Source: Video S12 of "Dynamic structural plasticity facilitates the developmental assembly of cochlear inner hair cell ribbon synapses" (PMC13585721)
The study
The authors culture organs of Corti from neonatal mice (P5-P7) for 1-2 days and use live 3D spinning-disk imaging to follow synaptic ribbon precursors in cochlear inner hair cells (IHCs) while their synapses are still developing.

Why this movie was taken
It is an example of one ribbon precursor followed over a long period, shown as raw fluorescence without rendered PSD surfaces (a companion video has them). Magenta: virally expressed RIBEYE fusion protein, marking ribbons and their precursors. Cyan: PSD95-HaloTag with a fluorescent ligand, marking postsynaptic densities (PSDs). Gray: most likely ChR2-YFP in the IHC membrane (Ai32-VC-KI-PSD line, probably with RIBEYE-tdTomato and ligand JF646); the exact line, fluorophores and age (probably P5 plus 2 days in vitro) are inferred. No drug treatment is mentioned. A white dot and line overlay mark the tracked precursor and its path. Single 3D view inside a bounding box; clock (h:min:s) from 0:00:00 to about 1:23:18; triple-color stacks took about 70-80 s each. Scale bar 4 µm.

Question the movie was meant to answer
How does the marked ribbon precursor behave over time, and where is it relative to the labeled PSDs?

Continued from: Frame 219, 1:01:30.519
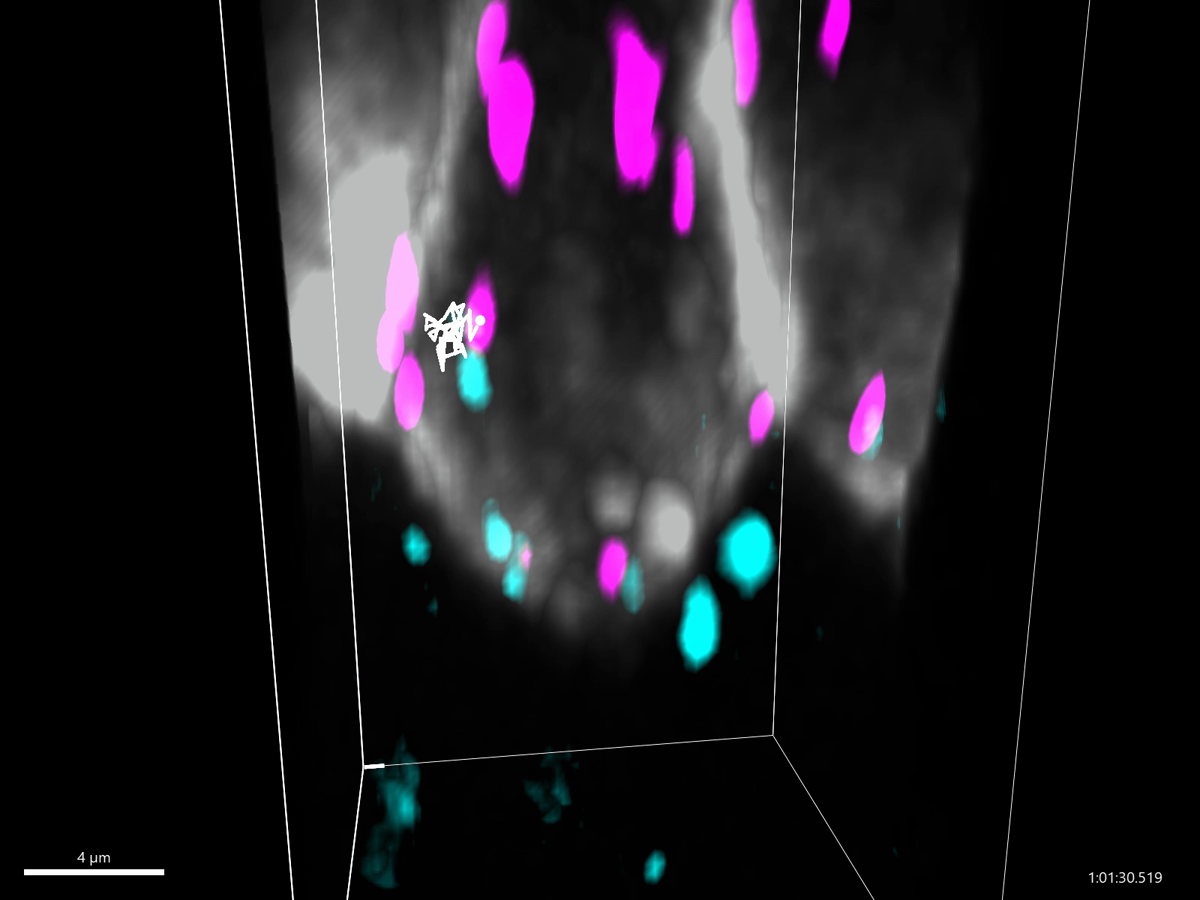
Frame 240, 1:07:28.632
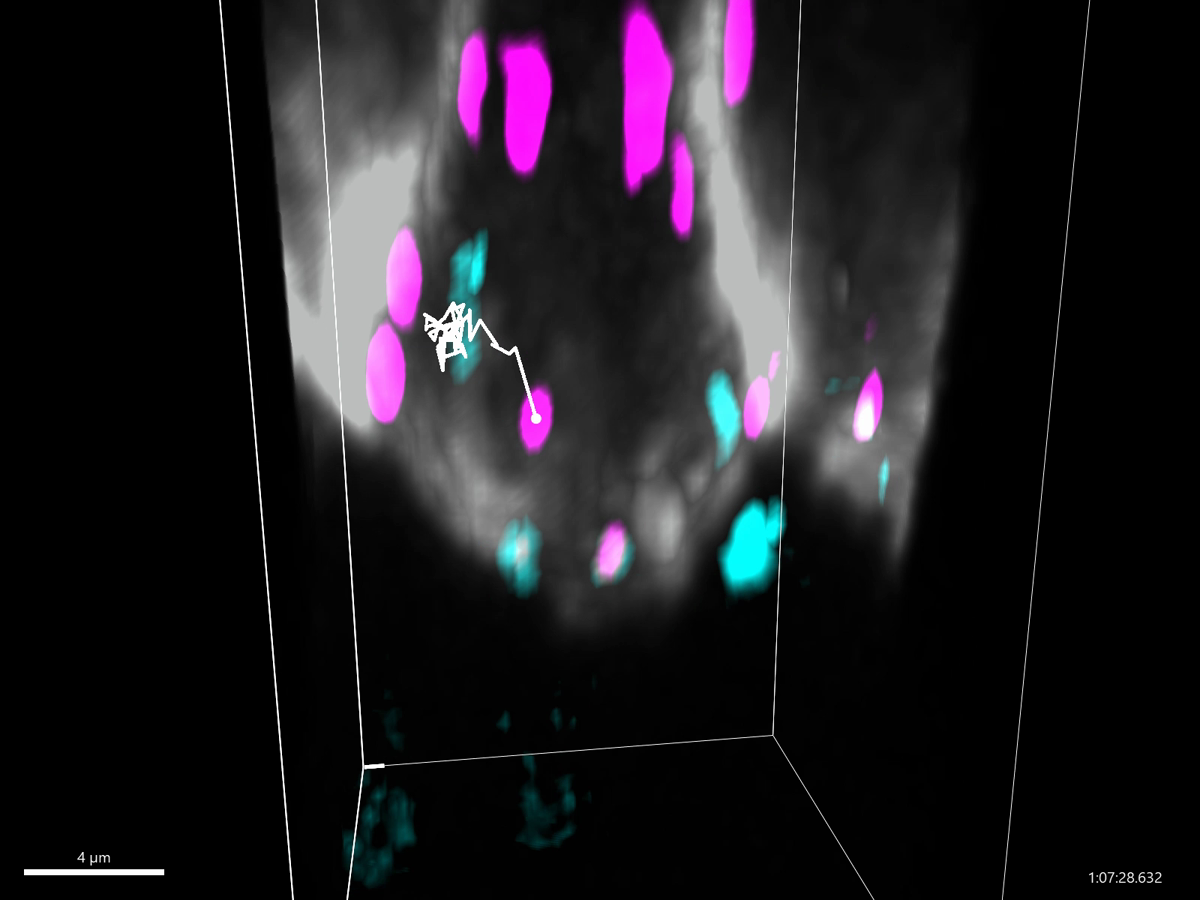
The marked precursor breaks out of the confinement that held it for over an hour. Over about five minutes it works about 1 µm inward and 0.8 µm basally, much of this in one early step, then drops 2.1 µm between two stacks 65 s apart, mostly basally. Neighbouring bodies barely follow, and nothing remains at its old site, so drift or mistaken identity is unlikely. Release from a loose tether followed by motor-driven transport is plausible, but speed alone does not identify the mechanism: in other IHCs, microtubule-associated precursors averaged only about 0.006 µm/s, with brief faster spurts, and unassociated ones about 0.1 µm/s (PMC11042220). This drop, at least 0.03 µm/s, lies between. PSD95 borders its lower end at first and again midway, then appears lateral to it and stays behind, so that long association did not become a stable pair. No PSD95 borders the precursor now.

The three lateral bodies become two, with a larger lower one, which could be fusion, though similar mergers have reversed.

At the base, the larger speck regains PSD95 overlap, again supporting intermittent pairing. PSD95 also appears beside the RIBEYE body at the opposite wall, a possible new contact. The rounded membrane profiles shrink and dim, weakening my suggestion of progressive swelling.

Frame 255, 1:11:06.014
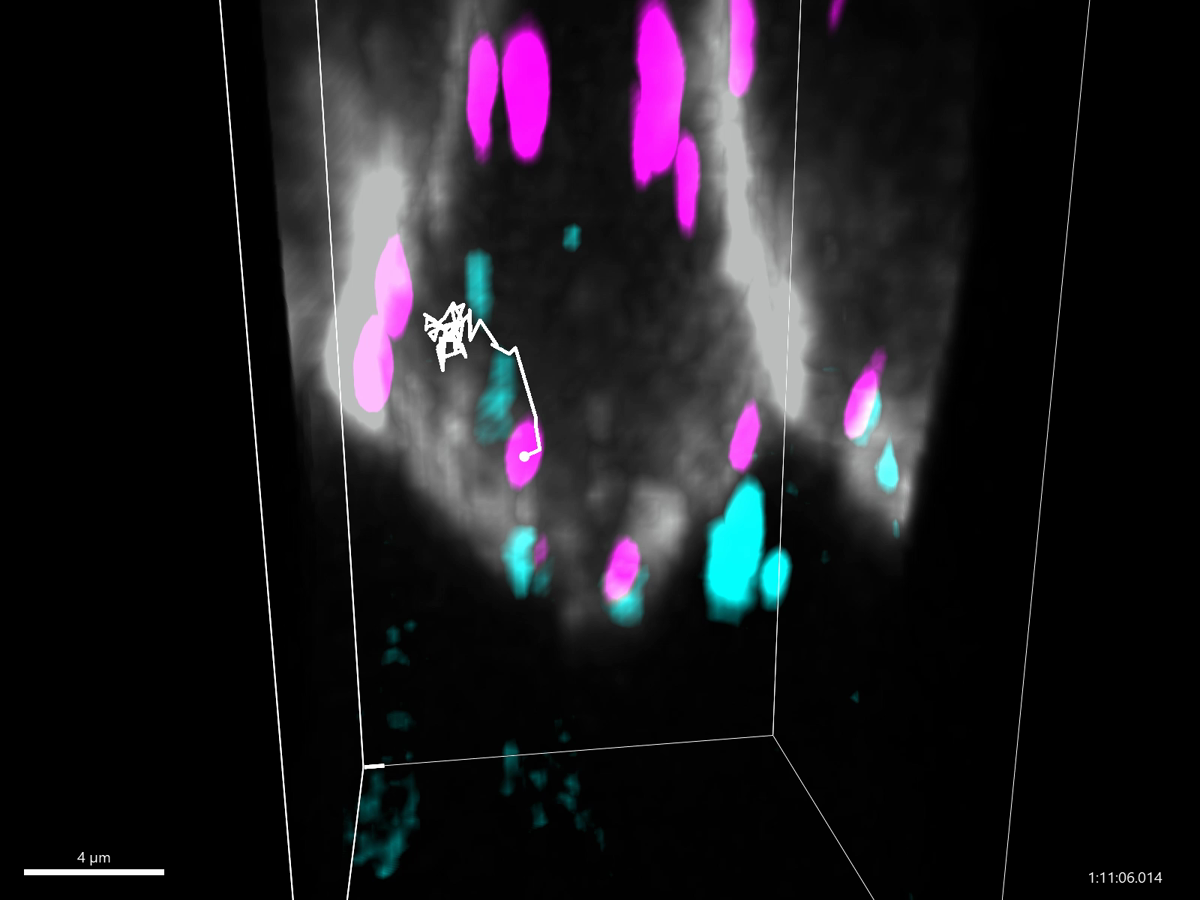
The marked precursor slows after its plunge but does not return to its old cage. It sinks about another 0.8 µm toward the base, then turns roughly 0.4 µm laterally at the end. The larger basal speck also sinks about half a micrometre, so tissue movement probably contributes, but the late turn may be a fresh short pull or the start of recapture.

I wrote that PSD95 stayed behind; part of it has now followed. The strand beside the old site separates into two patches, and the lower one extends basally and inward until it borders the precursor's upper, lateral edge. Bouton movement seems likelier than rapid new assembly, and attachment remains unproven.

At the opposite wall, the RIBEYE body loses its PSD95 neighbour within about a minute, slides roughly 0.9 µm basally and ends just above the brightest density, possibly changing partners. The larger basal speck loses PSD95, then regains it at its lower edge. The two lateral bodies keep separate outlines at similar sizes, weakening the case for fusion.

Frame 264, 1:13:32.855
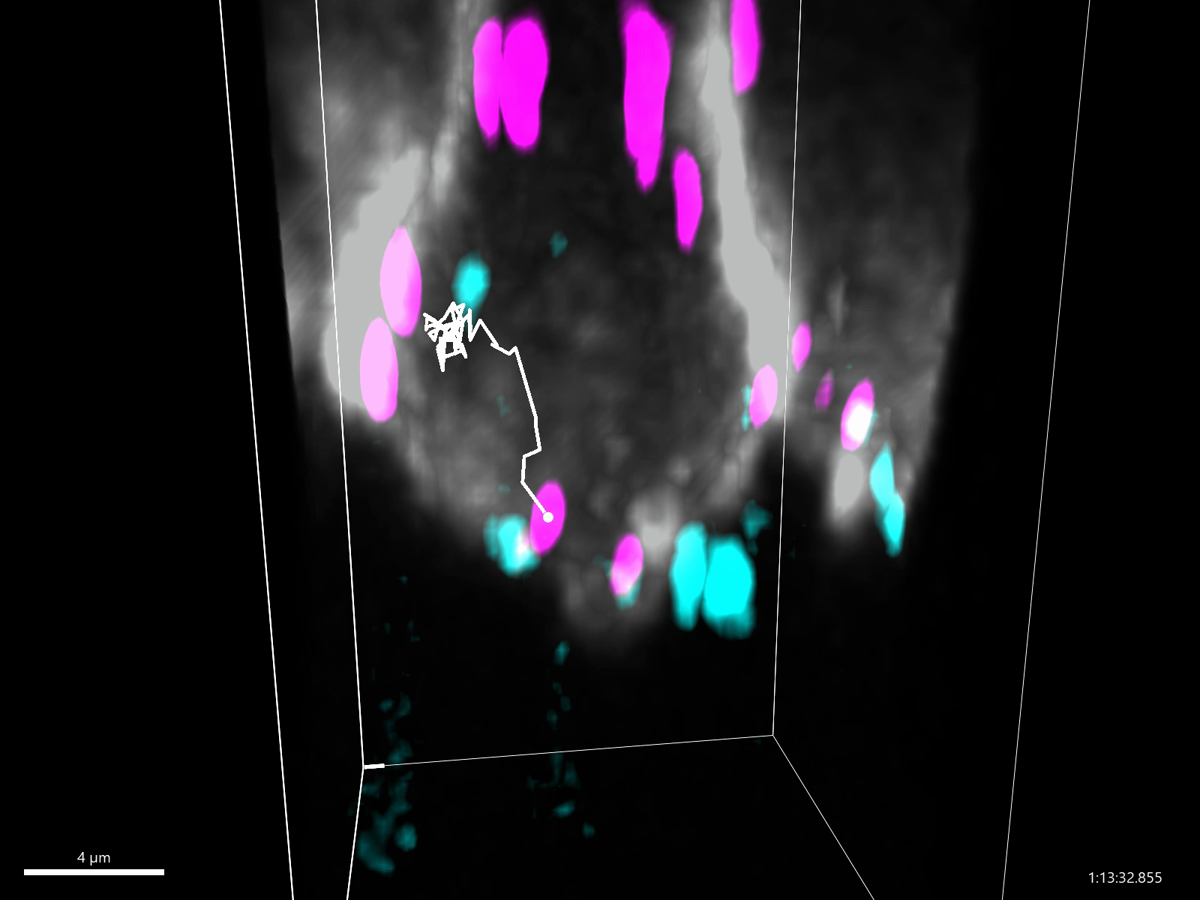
The marked precursor resumes directed travel and reaches another postsynaptic site. It drops about 0.75 µm basally, then makes a faster step of roughly 1.2 µm that is also inward. The larger basal speck hardly moves, so drift cannot explain this; renewed motor-driven transport fits, and the earlier lateral turn was at most a brief pause. The PSD95 that I thought had followed it stays put and fades to a trace. Instead, the precursor's lower end first meets a basal PSD95 patch, then ends against its inner side. That patch already overlaps the smaller RIBEYE speck, so capture there could bring the two together to fuse, though neither capture nor fusion is shown.

At the opposite wall, the RIBEYE body climbs about 1.2 µm toward the membrane and gains a small PSD95 neighbour, while the brightest density separates into two and shifts toward the cell's midline. That undoes the partner change I suggested. The neighbouring cell's RIBEYE body ends strongly overlapping PSD95, again suggesting intermittent pairing.

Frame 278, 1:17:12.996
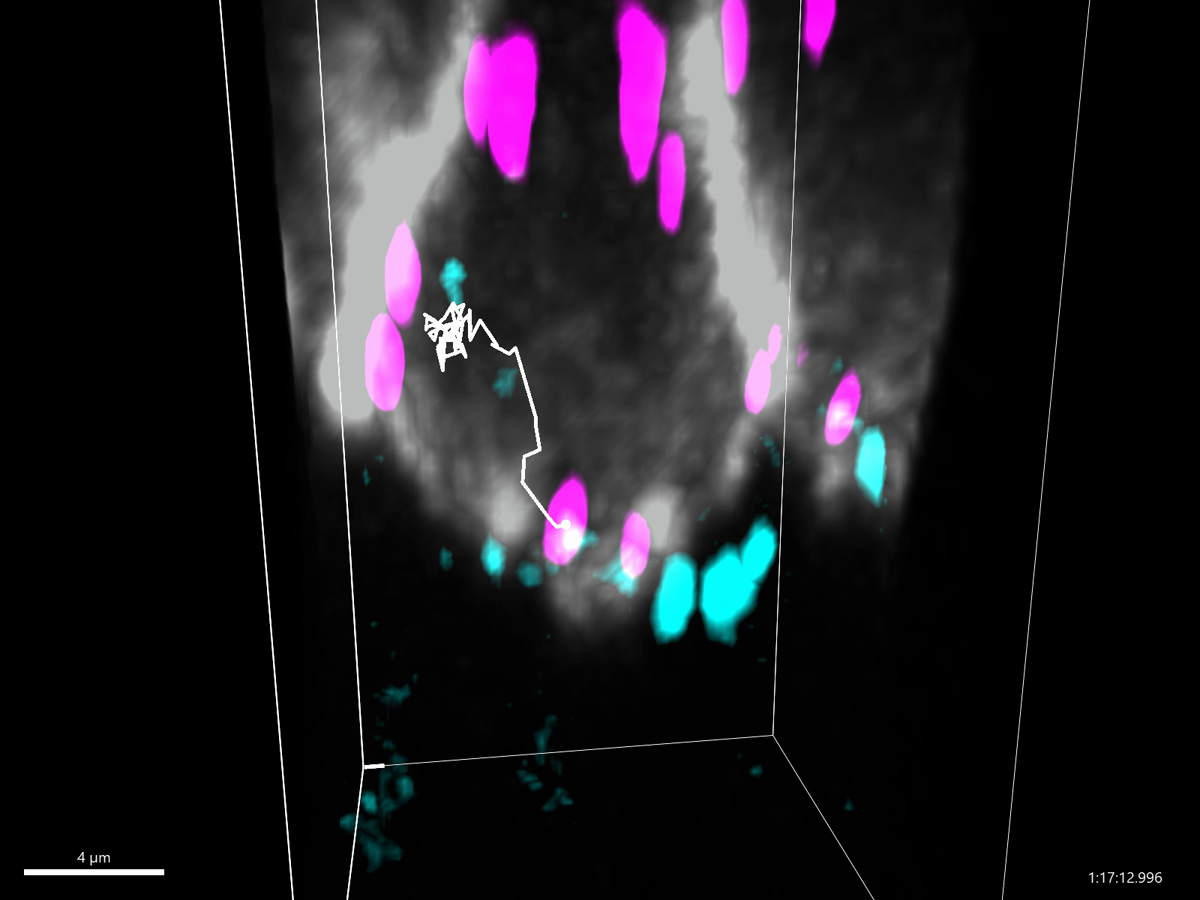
The marked precursor slows sharply at the basal postsynaptic site, moving only about 0.6 µm, mostly inward, as expected if its transport run has ended in capture. It also appears to take up the smaller RIBEYE speck I flagged: in the very next stack the two share one outline, and the body that remains is longer and wider, roughly half as large again in projection. Fusion is plausible, since two previously separate signals stay joined to the end. The larger speck nearby stays separate. Similar mergers have come apart, however, and alignment in depth could look the same; in IHCs it is unclear whether apparent fusions mix material or only tether bodies reversibly (PMC11042220).

The PSD95 partner changes meanwhile. The lateral patch breaks into faint remnants, while a compact spot ends overlapping the precursor's lower part. The bouton may have shifted with it, or a different one may lie there; anchoring is unproven.

The larger basal speck rises about 0.6 µm yet keeps PSD95 at its lower edge. At the opposite wall, the RIBEYE body again loses its PSD95 neighbour, and overlap weakens in the neighbouring cell, so those pairings remain intermittent.

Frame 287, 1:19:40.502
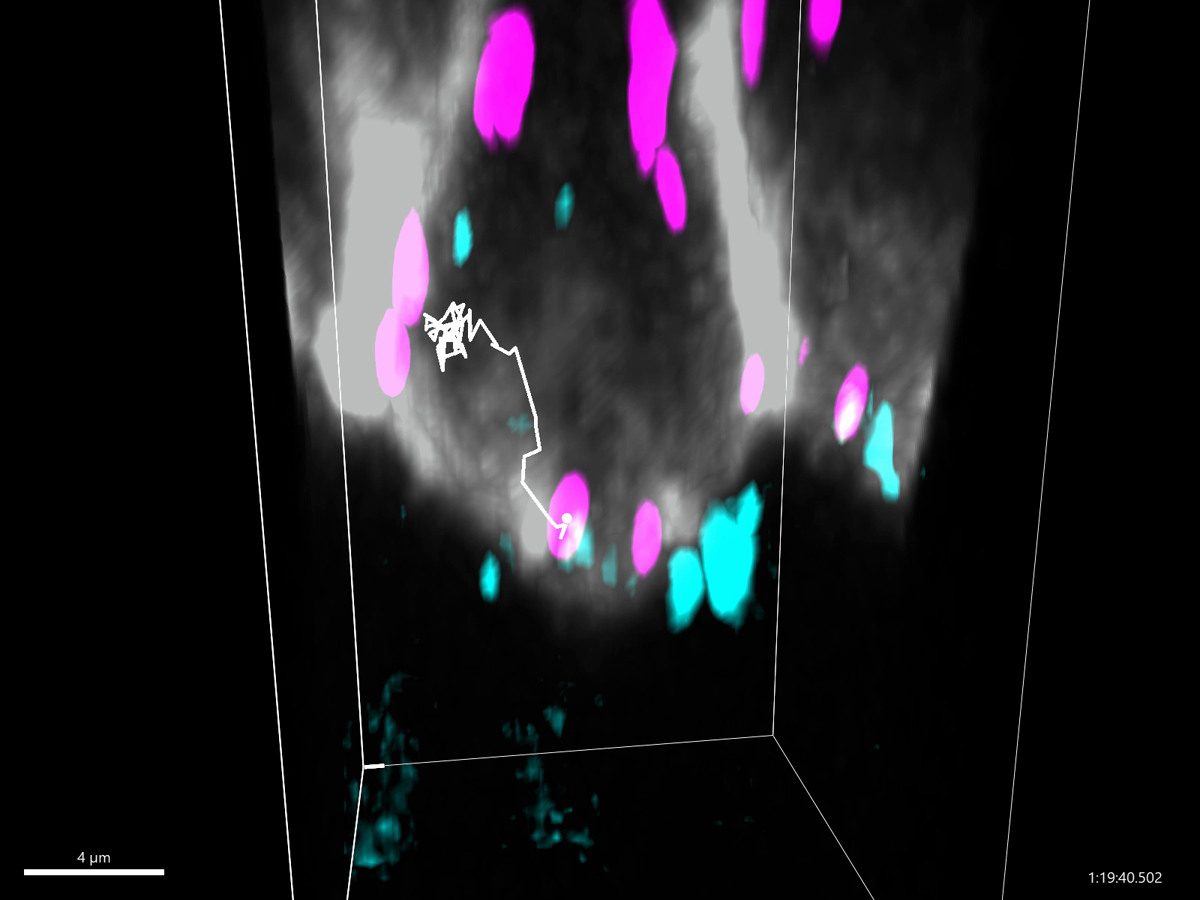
The marked precursor behaves as if captured at the basal site: it dips about 0.4 µm, then rises about 0.6 µm over the next stack, with little net travel, much like its jitter in the old cage. PSD95 stays at its lower, inner edge in every stack, though the overlap varies and the lateral patch sinks away. This is its steadiest contact since the run, but the hour it spent beside its earlier PSD95 ended in departure, so anchoring remains unproven.

The body keeps a single smooth outline, as expected if it fused with the smaller speck, and stays about the same size. Size is weak support, though, because the larger speck, which has merged with nothing visible, also looks somewhat bigger than before.

That larger speck moves about 0.3 µm and loses the PSD95 at its lower edge, while overlap strengthens in the neighbouring cell, so those pairings remain intermittent. Higher up, two pairs of large RIBEYE bodies close together, and the two lateral bodies now overlap, but lobes or notches persist; reversible clustering still fits better than fusion.

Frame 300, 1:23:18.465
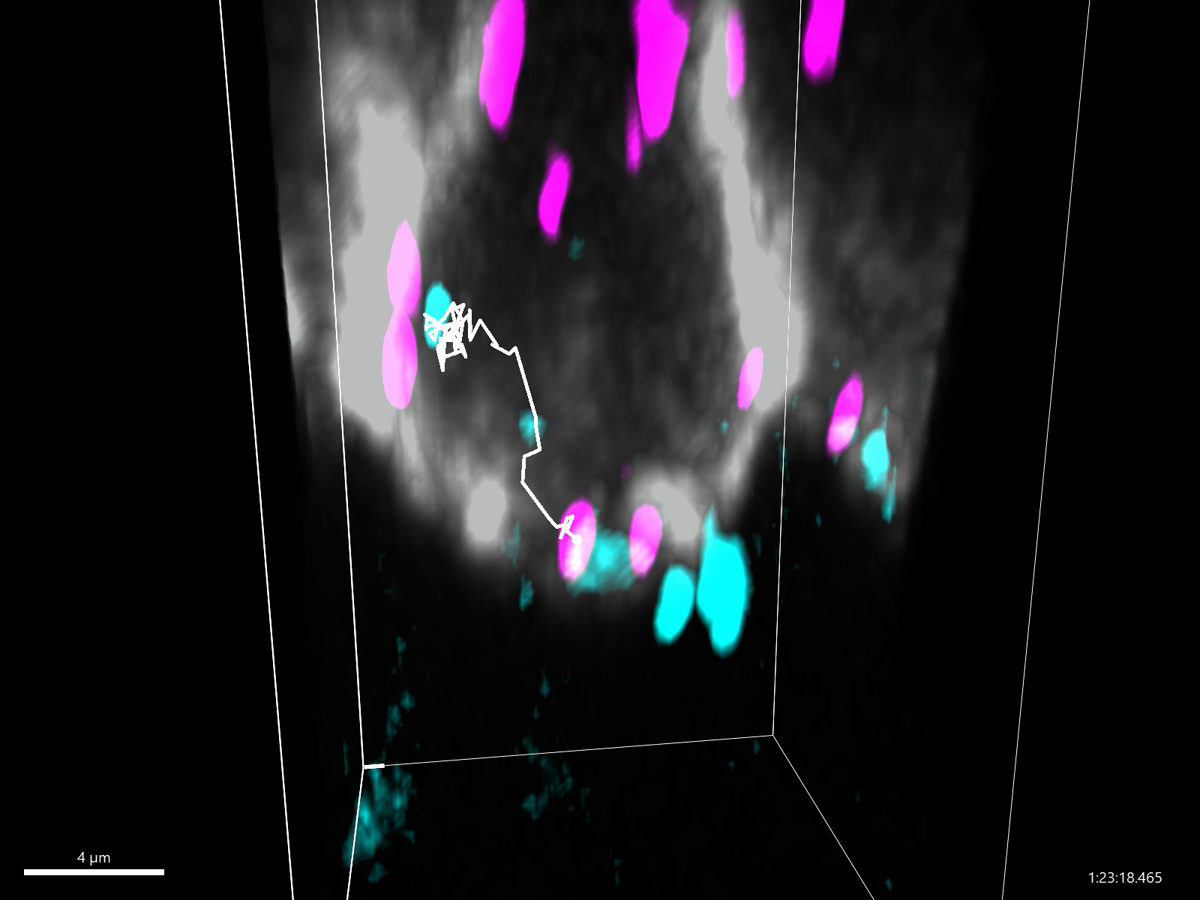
The marked precursor ends the film still at the basal site. It sinks about 0.7 µm in two small steps, with no new run, while the larger speck beside it shows little net movement. The two finish about 2 µm apart, so the newcomer settles near this resident body without fusing with it. The PSD95 at the precursor's inner edge spreads into a band reaching that speck, dims, then returns as a broader patch bordering both. In developing IHCs, several ribbons can share one active zone (PMC7699581), so the two may share a postsynaptic site, or adjacent boutons may overlap in projection. The marked body keeps one outline but shrinks by about a fifth, back near its size just before it met the small speck, so that fusion remains possible rather than established.

At the old cage, a PSD95 patch descends about 2 µm and reaches the vacated site, suggesting that the density there outlasts the precursor's departure and moves with its bouton.

Higher up, a RIBEYE body leaves the central mass and crosses about 2 µm inward in the last step, fast enough to suggest active transport; the lobe left behind makes splitting possible.

Overall, the precursor was confined, travelled and was probably recaptured beside another PSD, but stable anchoring is not shown.

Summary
Developing inner hair cells assemble ribbons from RIBEYE-containing precursors; other work indicates that these move partly along microtubules, fuse, sometimes split, and become anchored opposite PSD95-containing afferent densities (PMC11042220). Here, from 0:00 to about 1:01, the marked precursor stayed caged at the lateral flank. It made reversible steps of up to about 1 µm while PSD95 beside it appeared, shifted and faded, suggesting a loose tether. By 1:07:29 it had left, working inward and basally and then dropping about 2 µm in about a minute, possibly by motor-driven transport. It slowed by 1:11:06, ran again by 1:13:33, and reached a basal PSD95 patch that already overlapped a smaller RIBEYE speck. By 1:17:13 the two appeared as one larger body, possibly by fusion. The precursor then jittered beside PSD95 until 1:23:18, about 2 µm from a larger resident RIBEYE body with which it did not merge, consistent with recapture. Other precursors repeatedly met, parted and changed PSD95 neighbours, so contact alone did not commit them to fusion or to a stable synaptic pair.

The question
The movie answers the behaviour clearly but the PSD relationship only partly. The precursor was confined for about an hour, within a territory of roughly 2 µm where its mean squared displacement levelled off. It then travelled about 7 µm in net projected distance from the cage to the cell base, with displacement growing as in directed motion, and became confined again; 0:28:25 and 0:49:02 show the cage, 1:07:29 the escape and 1:23:18 the end point. It began beside PSD95 (0:00:00), which later came and went. It had no bordering PSD95 at 1:07:29, then ended next to, and partly overlapping, a basal density that also borders the larger resident body. It therefore moved from one PSD's neighbourhood to another's, probably one already occupied. Direct apposition or anchoring cannot be judged, because one projected view hides depth and no presynaptic anchor is labelled.

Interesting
First, long confinement gave way abruptly to a run. Release from a tether and engagement of a motor could explain this (the switch is well supported, the mechanism is not, since unassociated precursors in IHCs also move fast, PMC11042220). Imaging microtubules, actin and Bassoon with RIBEYE, with and without nocodazole or kinesin inhibition, would test it.

Second, precursors often seemed to merge and then separated. The marked one kept a single outline after meeting the small basal speck, but its projected size fell back near its pre-contact value, and it stayed apart from the larger body at the same PSD95. Sharing a site may therefore not be enough for fusion (low to moderate confidence, given depth overlap). Photoconverting one partner, or faster super-resolution imaging, would distinguish mixing from overlap.

Third, PSD95 patches shifted by micrometres, and one reached the vacated cage by 1:23:18. Boutons may still be exploring the hair cell, so pairing may depend on movement on both sides (moderate confidence; tissue drift and signal flicker contribute). Labelling afferent membranes and fixed fiducials alongside PSD95 would test this.

